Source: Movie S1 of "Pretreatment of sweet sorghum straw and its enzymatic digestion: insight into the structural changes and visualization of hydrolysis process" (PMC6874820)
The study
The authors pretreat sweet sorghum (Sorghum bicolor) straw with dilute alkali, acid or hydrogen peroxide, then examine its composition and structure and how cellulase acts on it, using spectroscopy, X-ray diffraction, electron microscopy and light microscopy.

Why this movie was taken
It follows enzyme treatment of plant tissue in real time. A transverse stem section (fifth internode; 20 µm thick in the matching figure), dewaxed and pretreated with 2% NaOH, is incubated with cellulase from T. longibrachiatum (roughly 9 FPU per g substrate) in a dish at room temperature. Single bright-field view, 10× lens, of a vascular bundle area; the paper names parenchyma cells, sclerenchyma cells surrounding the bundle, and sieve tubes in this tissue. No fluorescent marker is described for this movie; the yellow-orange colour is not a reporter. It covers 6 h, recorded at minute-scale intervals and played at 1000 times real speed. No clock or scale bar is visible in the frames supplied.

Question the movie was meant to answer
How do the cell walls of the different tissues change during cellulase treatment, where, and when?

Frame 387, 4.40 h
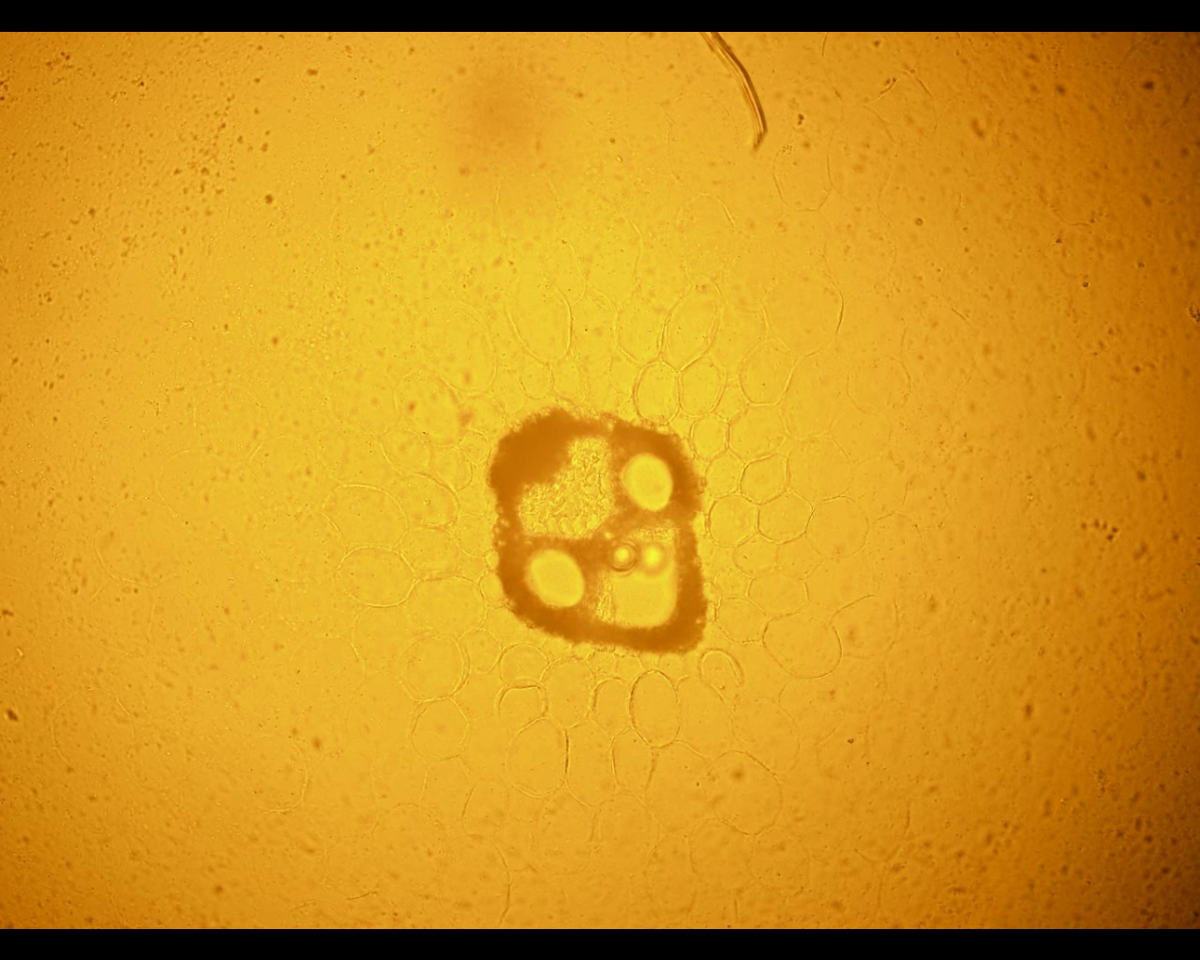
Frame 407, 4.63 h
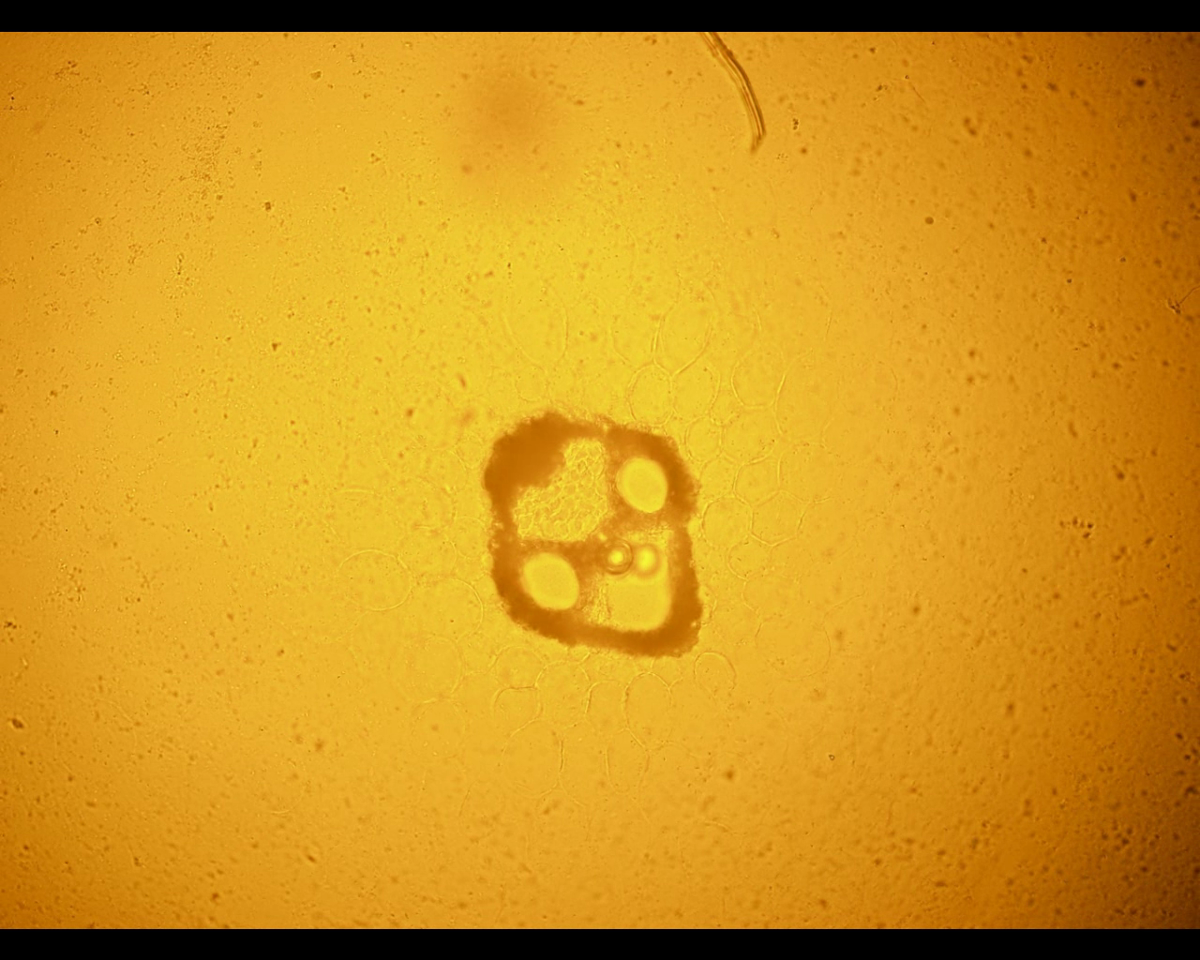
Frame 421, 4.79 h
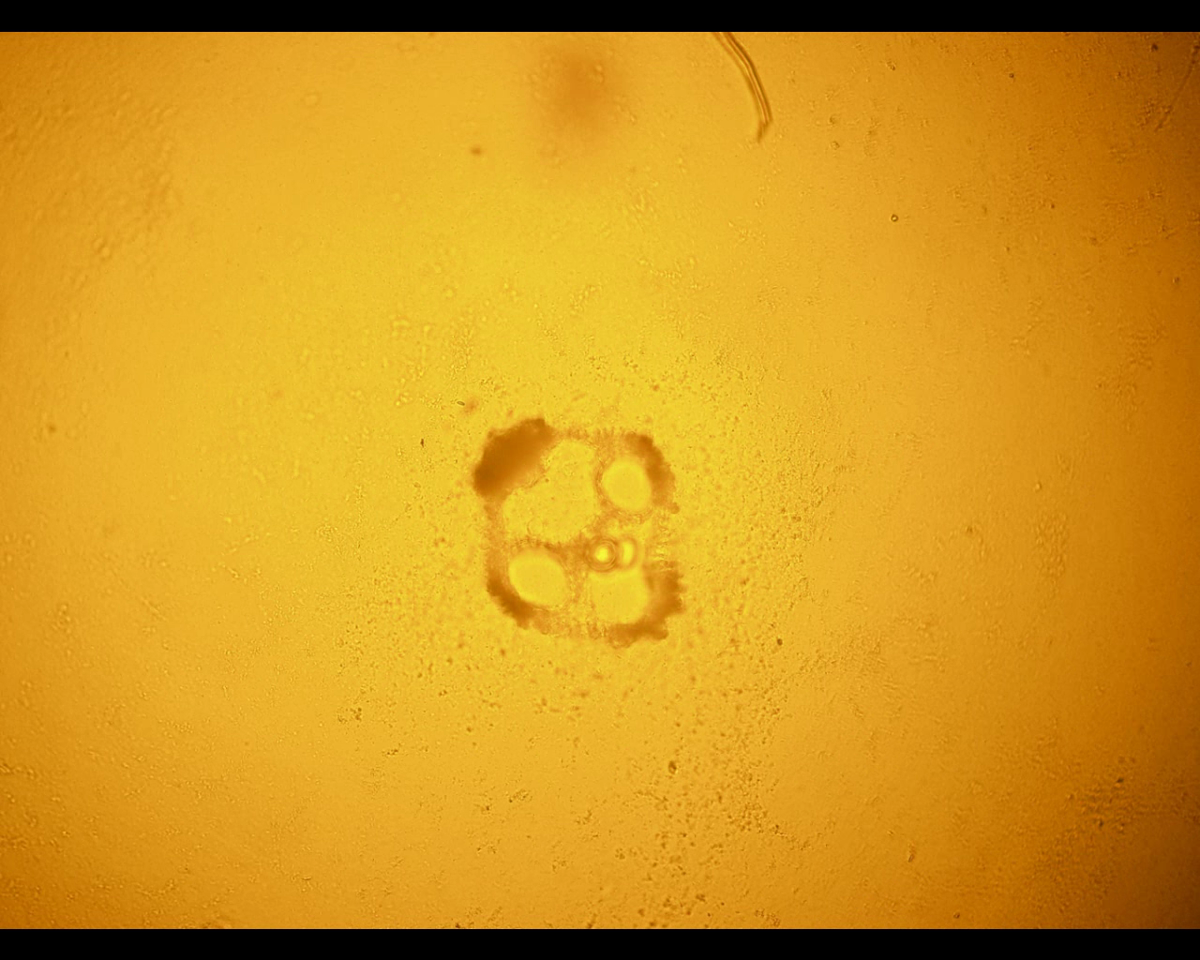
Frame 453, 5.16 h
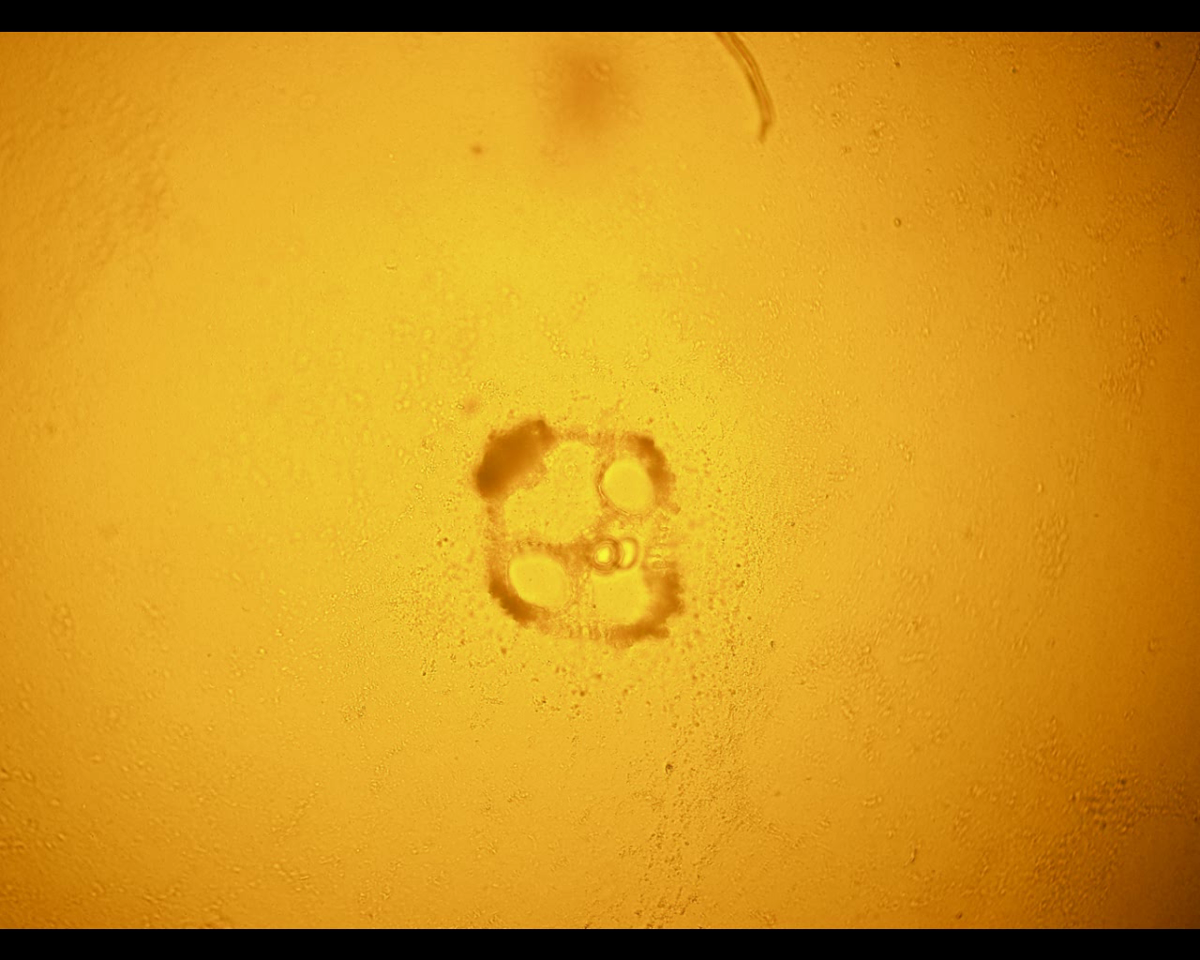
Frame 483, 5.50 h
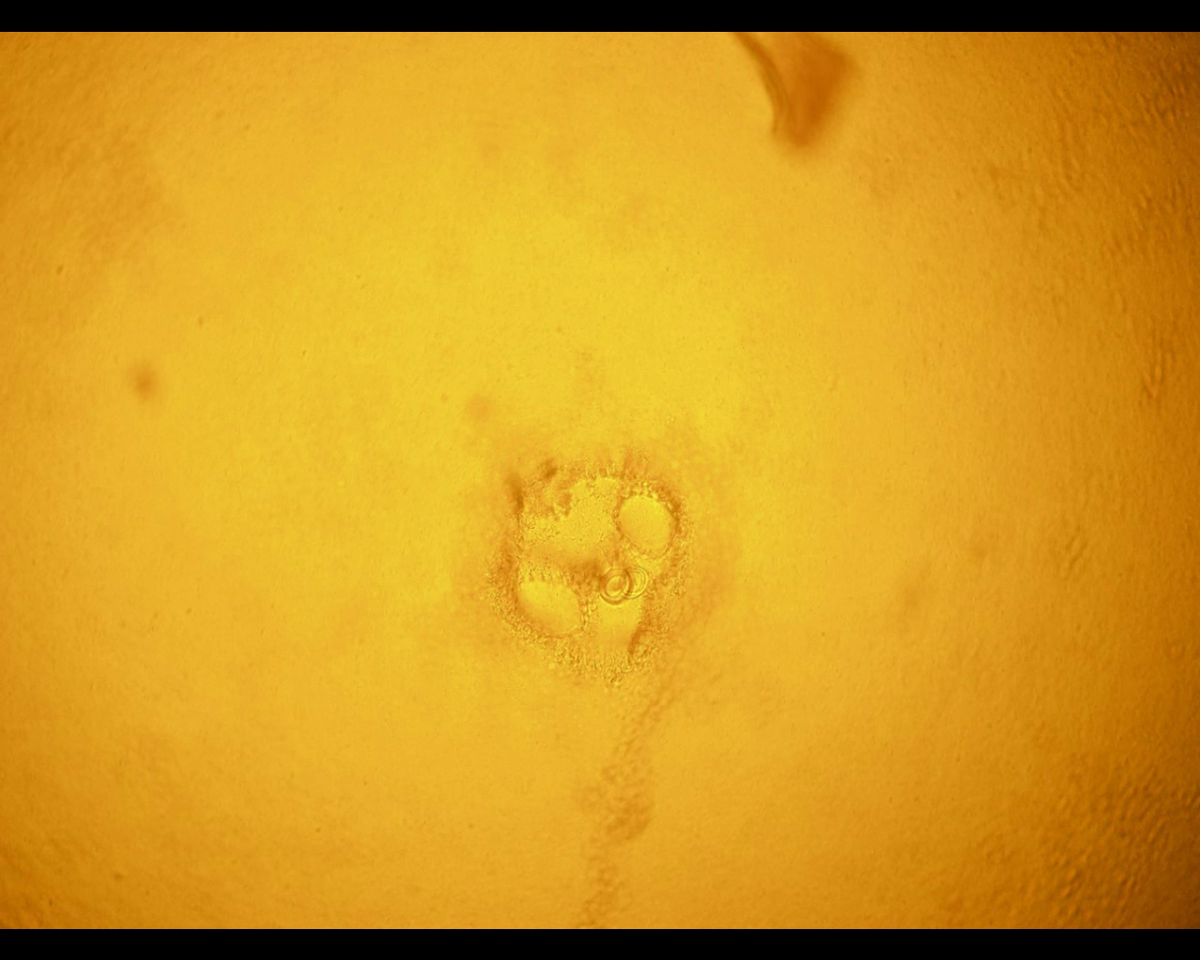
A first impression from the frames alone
The fibre sheath holds for over four hours, then is lost in abrupt steps only after the parenchyma has gone. Seen: the dark sheath stays nearly complete to 4.63 h, with only a ragged margin and a notch, while the parenchyma fades gradually over about three hours. By 4.79 h the sheath is pale and broken in its thin parts, and by 5.30 h only patches remain. Inference: such delayed, step-like loss does not look like slower surface erosion of a more lignified wall. It fits a threshold process, such as fibres detaching or tipping once the parenchyma and the joints between fibres no longer hold them. If so, the order of tissue loss partly reflects mechanical support as well as wall chemistry. Air clearing from lumens, refocusing or disturbance of the dish are serious rivals.

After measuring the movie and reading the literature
Fibre ring loss: jumps match breaks in record
In one movie of one plant vein, the tough fibre ring outlasts most of the soft tissue but was already thinning from its edges, and all four large jumps in its loss fall where the surrounding scene also changes between still photographs, so the movie cannot show why, or how suddenly, the ring fails.

The decisive tests, namely z-stacks, an undisturbed dish, and degassed and no-enzyme time-lapses, were not available. Everything here rests on one bundle in one movie.

A grass vascular bundle is ringed by thick-walled fibres. In this alkali-treated sorghum section under cellulase, the soft parenchyma fades first and the ring last. The first reader saw the ring hold, then vanish in steps, and suggested mechanical failure.

The late loss is seen. The share of ring still dark is 0.84 at nominal 4.65 h, 0.35 at 5.0 h and 0.09 at 5.5 h; narrow sides go first and the phloem cap last.

The ring was not simply holding, however. Between frames 201 and 410 all six regions outside the cap lost dark area, the top edge most (0.96 to 0.67), while the cap stayed at 0.99. Blur and misalignment are too small to explain this. The ring's outer radius hardly changed, so the loss is patchy rather than uniform.

The steps are harder to read. The movie is 46 stills. All four losses above 0.05 fall on transitions where fine texture outside the bundle no longer matches (0.17-0.29; chance 0.19, 95% 0.27). None of the 11 well-matched pairs before them loses more than 0.02. Focus and position also change there.

Several measurements go against a simple artefact. Two other poorly matched late pairs show no loss. At coarser scale only two of the four loss transitions are near chance, and the first, 410-420, keeps some match. By the nominal clock the three largest steps take only 3.4-6.8 min, about ten times faster than just before. Either the loss truly accelerated or the clock is uneven; Fig. 4, matched by eye, suggests uneven. Tissue failure could also have caused the scene change.

So the cause is untested. Edge-first thinning followed by clearing across disturbed or poorly timed intervals is my best reading (about 50%). Fibres tipping once support is lost remains possible (about 30%): streaks about 17 um long in one flank would fit tipped segments of a 20 um section, but also remaining radial walls. Refocus alone is unlikely.

The paper says bundles degrade last and attributes it to lignin; Fig. 4d-e already shows the ring intact, then in patches. The nearest opened work, Miscanthus time-lapse, shows the same tissue order. What is left is edge-first loss measured in one bundle, and an open question of mechanism.

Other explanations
1. Mechanical threshold, fibres tipping or detaching once support is lost (about 30%, alone or mixed). For: tenfold nominal speed-up; bundle shift and rotation at the steps; radial streaks in one flank at frame 441, about 25 px or 17 um by my scale estimate from Fig. 4, near the 20 um section thickness. Against: 0 fibres followed falling; no clear flank period; the flank is itself about that wide, so remaining radial walls would look alike; thin-first order also fits erosion. No test of support was possible. 
2. Refocus alone (about 5%). For: focus changes at 411 and later; early between-still transitions 20-25 and 30-36 raised dark fraction by 0.13 and 0.11. Against: the ring inclusion at 441 looks again much as at 410, but the flanks stay pale; the outline is broken. 
3. Air or opaque filling clearing from lumens (about 5%). For: plateau-like tone. Against: ragged, missing patches. No degassed control. 
4. Uneven clock or handling with little tissue change (about 10%). For: Fig. 4 panels are stated as 60 min apart, yet by eye 4d matches stills at frames 301-345, 4e that at 457-481 and 4f that at 482-516, giving at least 1.25 and at most about 0.7 nominal hours. Against: matched by eye, and the sheath material does not return.

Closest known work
Nearest opened: PMC5736606 (passages): time-lapse of delignified Miscanthus sections in cellulase; parenchyma goes first, the sclerenchyma sheath stays and gains enzyme signal after parenchyma loss; has no-enzyme controls. Same order; no sheath collapse in the passages read. 
PMC6874820 (source, passages and figures): same bundle, same order, lignin explanation. 
PMC7786969 (passages): maize particles release sugar first, weaken, then break and disappear rapidly. Same delayed-failure idea; particles, not a sheath in place. 
PMC4169484 (passages): weakened fibres break under mixing forces; stirred slurry. 
PMC4513789 (passages): acid pretreatment separates cells at the sclerenchyma-parenchyma boundary; not enzyme time-lapse. 
PMC7154748 (passages): corn stover particles fragment during hydrolysis. 
PMC5512841 (passages): sclerenchyma expected to be more recalcitrant. 
PMC12142349 (passage): deformation complicates spruce hydrolysis time-lapse. 
PMC4062648: abstract only, not opened. 
Left as new: only the measured edge-first loss and its regional order in one bundle; the mechanism is untested.

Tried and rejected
Treating the frames as continuous: rejected, 46 stills. Raw dark area includes parenchyma walls, replaced by aligned regions. Outer-edge radius hardly moves (114 to 112 px), so it gives no support to uniform outer erosion. Blur and misalignment as causes of the early edge loss: tested, too small. Long nominal gaps as the cause of the breaks: not supported, a 17 min gap earlier still matched at 0.84 (181-201) while 3.4-6.8 min gaps at steps did not, unless the clock is wrong. Regular flank streak period: not found. Spearman 0.69 between match and change over 20 late pairs is descriptive, since successive stills are not independent. At threshold 0.66 one region had no pixels. Vessel alignment from frame 481 is approximate.

